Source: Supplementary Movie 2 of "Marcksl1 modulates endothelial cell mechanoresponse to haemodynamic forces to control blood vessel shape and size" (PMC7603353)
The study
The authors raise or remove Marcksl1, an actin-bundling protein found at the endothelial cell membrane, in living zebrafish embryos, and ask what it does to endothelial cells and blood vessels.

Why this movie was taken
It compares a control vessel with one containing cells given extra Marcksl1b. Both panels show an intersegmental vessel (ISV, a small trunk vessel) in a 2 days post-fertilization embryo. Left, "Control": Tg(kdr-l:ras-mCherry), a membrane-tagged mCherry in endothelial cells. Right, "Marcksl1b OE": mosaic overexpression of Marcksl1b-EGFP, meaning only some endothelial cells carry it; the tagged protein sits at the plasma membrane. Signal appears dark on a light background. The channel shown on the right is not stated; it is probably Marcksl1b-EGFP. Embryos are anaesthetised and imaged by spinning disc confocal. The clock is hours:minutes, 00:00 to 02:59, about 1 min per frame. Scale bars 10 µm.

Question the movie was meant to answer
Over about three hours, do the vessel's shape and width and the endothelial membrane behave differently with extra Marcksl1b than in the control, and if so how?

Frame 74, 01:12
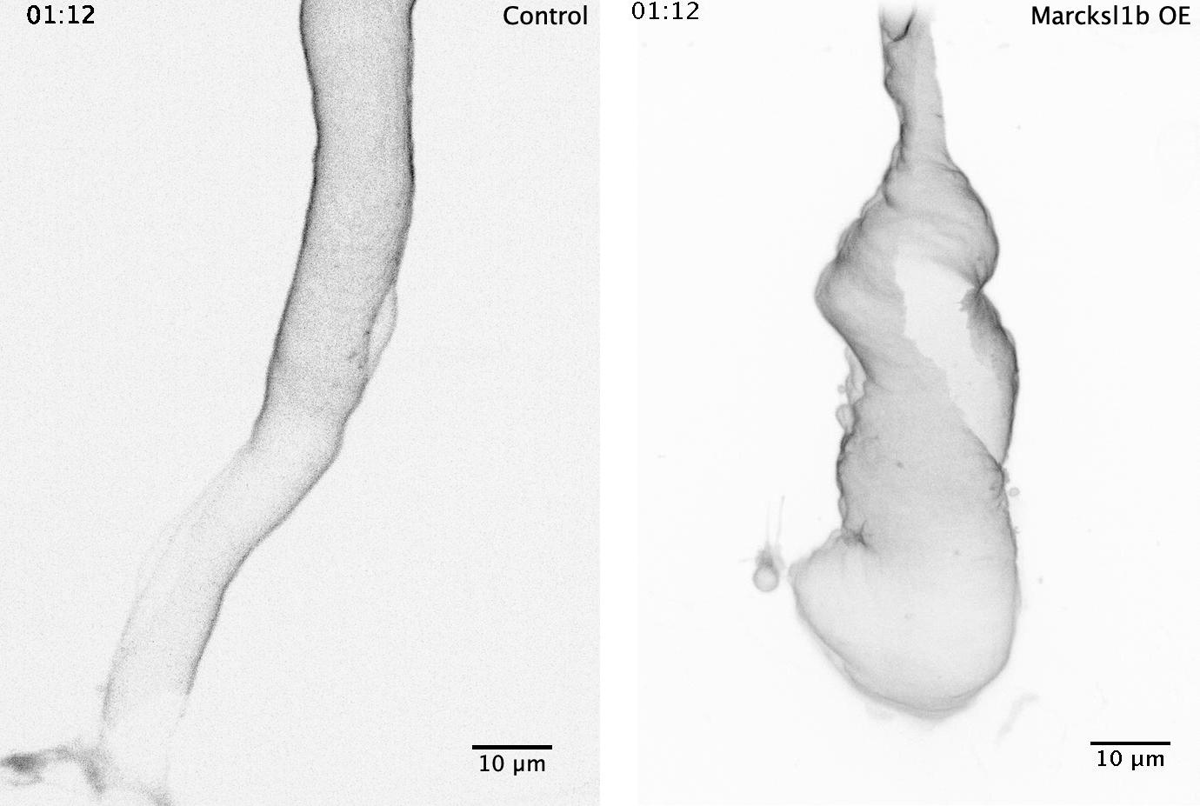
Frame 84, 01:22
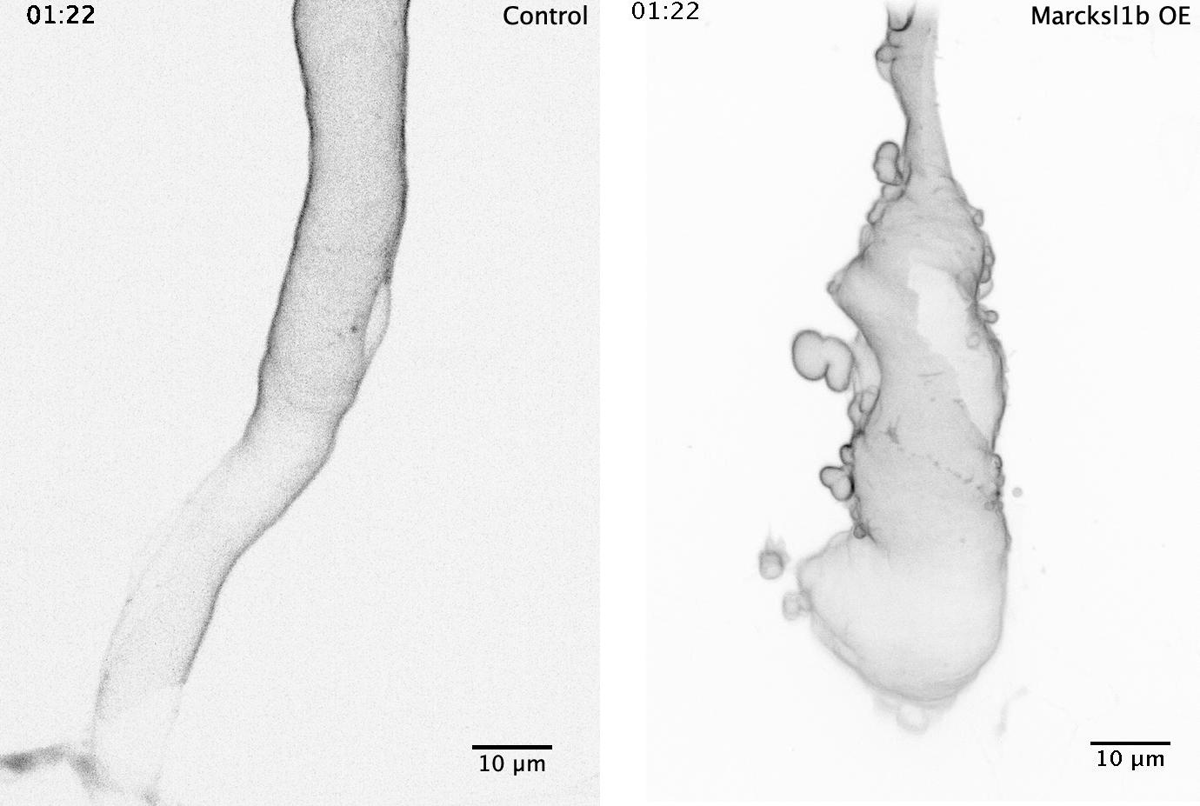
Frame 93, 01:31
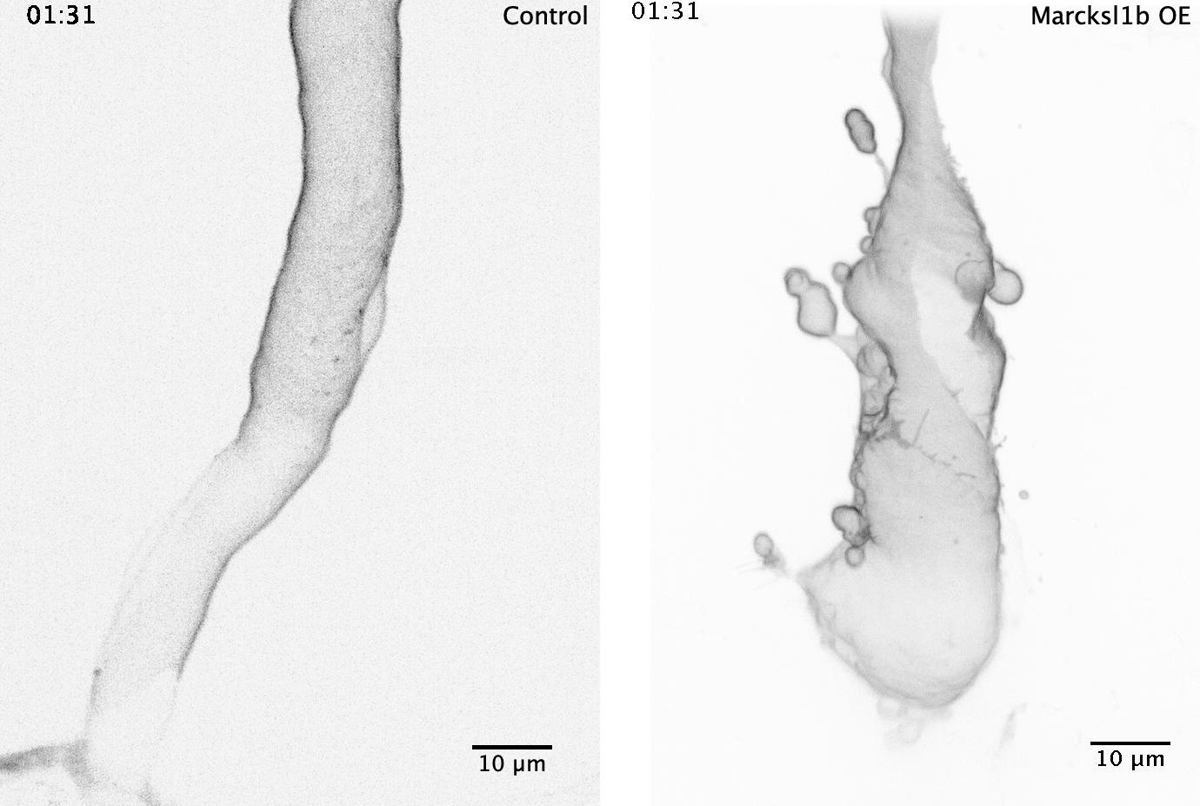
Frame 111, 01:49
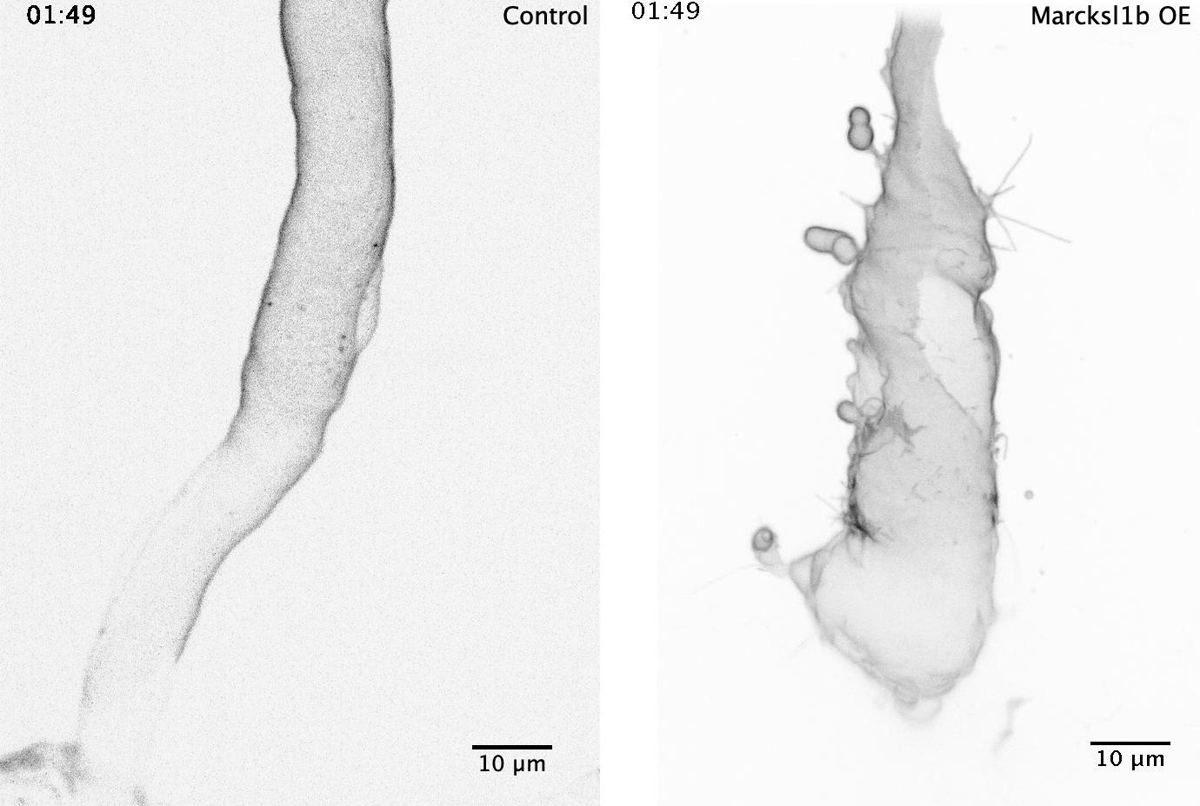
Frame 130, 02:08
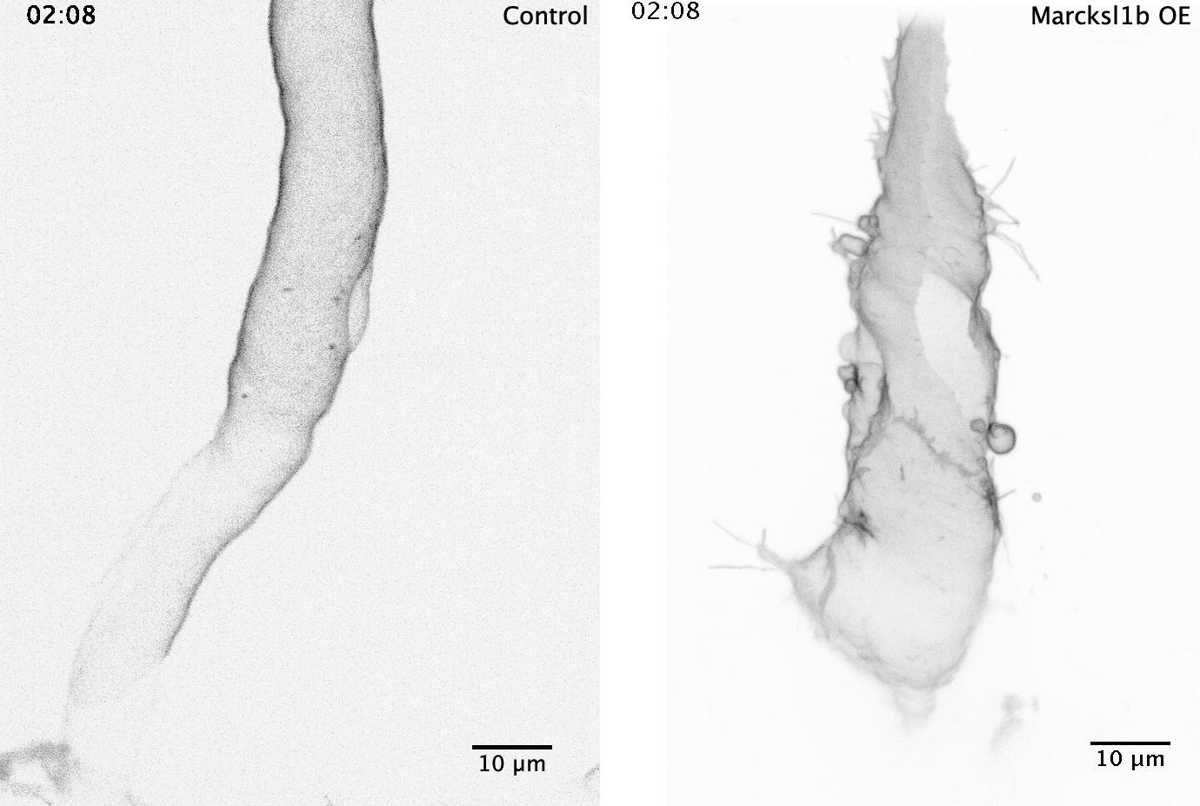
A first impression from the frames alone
A small free sphere appears beside the wall and stays behind in the tissue: a possible shed, Marcksl1b-carrying vesicle. Seen: a round body about 1.5 µm across is absent from the sampled frames up to 01:05. It appears against the flank at about 01:11–01:16, when small blebs sit there. It is then present in every sampled frame to 02:59. It hardly moves along the vessel axis. The gap to the wall opens from almost nothing to about 5 µm, partly because the wall draws in. Unlike the stalked blebs, it keeps its size and roundness for over 100 minutes, and no tether shows. Inference: the cell pinched off a bleb that lacks an active cortex. My notes followed stalked blebs that were all resorbed or unresolved and missed this body, so true scission may be rare and limited to small blebs. Debris, a tether too thin to see, or a bleb from an unlabelled focal depth remain possible.

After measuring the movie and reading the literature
A vessel bleb that probably came loose
In a zebrafish vessel given extra Marcksl1, a small membrane ball appears beside the wall and stays there with no visible attachment for over 100 minutes; how it arose is not seen, but in another of the paper's movies one of two large blebs that lost their visible stalk stayed apart for about five hours, while the other later filled with actin again.

The Movie 2 sphere is real, but its release was not seen, and the tests that would prove release (depth, bleaching, a lumen dye, matched controls) cannot be run on these movies.

Endothelial cells with extra Marcksl1 push out blebs on their tissue side under blood pressure. The paper reports that 52 of 100 retract and 27 of 100 persist. The question is whether some come off.

In Movie 2 nothing is beside the wall in frame 71; in frame 72, about 01:10, a body of about 1.5 µm is there. It dims in frames 76-80, then stands clear to the end. The gap reaches at most 4.9 µm, partly because the sphere itself moves. No tether shows in averages of up to 41 frames. Against the reader's account, no neck or growth is seen, and the signal falls by 38%, more than the wall's 18%. In a maximum projection it could have come from behind the vessel.

Movie 3 shows two large blebs whose visible stalk was lost. In one, the bleb leaves the wall at about 03:45; its stalk, first rich in actin, thins and disappears by 04:40-04:45. The 5.4 µm ball stays with little or no actin for five hours, then breaks up at 09:50. An unlabelled phagocyte could have caused the break-up. If this ball was truly severed, release is not limited to small blebs.

The second bleb counts against the claim. Its stalk was no longer clear after about 06:50, although filopodia kept passing near. At 10:15 one reached it; actin then rose around the whole ball, and it split and shrank. It may have been reconnected, wrapped, or never cut. So 'no visible tether', the chief evidence in Movie 2, is not proof.

Free-looking bodies were seen in 1 of 5 other movies opened, and in 1 of the 4 with Marcksl1 overexpression; Movies 4, 6, 7 and 12 showed none in sampled frames. Dependence on Marcksl1 is untested: the wild-type vessel in Movie 3 lacks the membrane marker, and the Movie 2 control uses another channel.

I put separation of the Movie 2 sphere at about 60%. The searched text, Figs 4 and 5, movie descriptions and peer review do not mention detachment; the Supplementary Information and the images of Figs 6, 7 and 9 were not opened. Bleb shedding is known in cancer cells, and small endothelial vesicles in zebrafish. What is left as new is one followed stalk loss in living vessels, and one free-looking ball that regained actin.

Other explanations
1) Still joined by a tether too thin to see (about 20%). For: s2 in Movie 3. Against: averages show none; the sphere wanders and in 109 min neither refills nor retracts.
2) Bleb debris made earlier or elsewhere, or behind the vessel, that moved into view (about 15%). For: full-size in one frame, dims at 76-80 and brightens again, and a maximum projection hides faint bodies under the vessel. Against: first seen touching the flank; the place was empty in sampled earlier frames.
3) Apoptotic body, or vesicle carried by an unlabelled phagocyte (about 4%). For: phagocytes are unlabelled in all these movies, and a phagocyte could also explain how s1 broke up. Against: no dying cell seen and the overexpressing cell persists.
4) Tagged-protein aggregate, or image artefact (about 1%). Against: ring-like profile; in Movie 3 the bodies carry a separate membrane marker; over 100 consecutive frames with own motion.

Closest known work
Nearest opened: PMC7603353 (source): same blebs, with failed actin reassembly making them persist; detachment is not described. PMC8384253 (opened, passages): endothelial vesicles labelled with kdrl:mCherry-CAAX in live zebrafish larvae and taken up by macrophages; 23-808 nm by cryo-EM, not micron-size blebs seen to lose a stalk. PMC10753850 (opened, passages): commentary that blebs may be cut off as extracellular vesicles, mechanism open; cancer cells. Abstract only: PMC4484459 (1-10 µm large oncosomes from shed blebs of cancer cells: same size and route, other cell), PMC11906356 (blebbisomes, actively blebbing, unlike these passive balls), PMC10110397 (endothelial membrane cysts, kugeln, in endoglin mutants; fate not checked). Left as new: one followed case of a pressure-driven endothelial bleb losing its stalk and remaining in living tissue, and one free-looking sphere regaining actin. Kugeln's original paper was not found by the one search made.

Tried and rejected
Neck or growing bleb in frames 66-72: not found. Tether in averages: not found, though a swaying one would blur. Older static speck: a different body. Line-scan for a tether to s2: contaminated by the vessel and a neighbouring labelled cell, so no test. Wild-type side count in Movie 3 (one 29-px hit): withdrawn as a control, because wild-type cells there lack the magenta marker. Control panel count in Movie 2: no lasting body, five frames with one or two passing hits on or near the vessel; weak, because the channel and noise differ. s1 green ran up to 4 units above background in some frames; faint rings look like compression ringing, but a little actin cannot be excluded. Automatic sizes of s1 were often half-rings, and tracks jump after frame 120 (s1) and 136 (s2); those values are not used. Small magenta bodies in Movie 3 may come from the labelled neighbouring cell and are not counted.

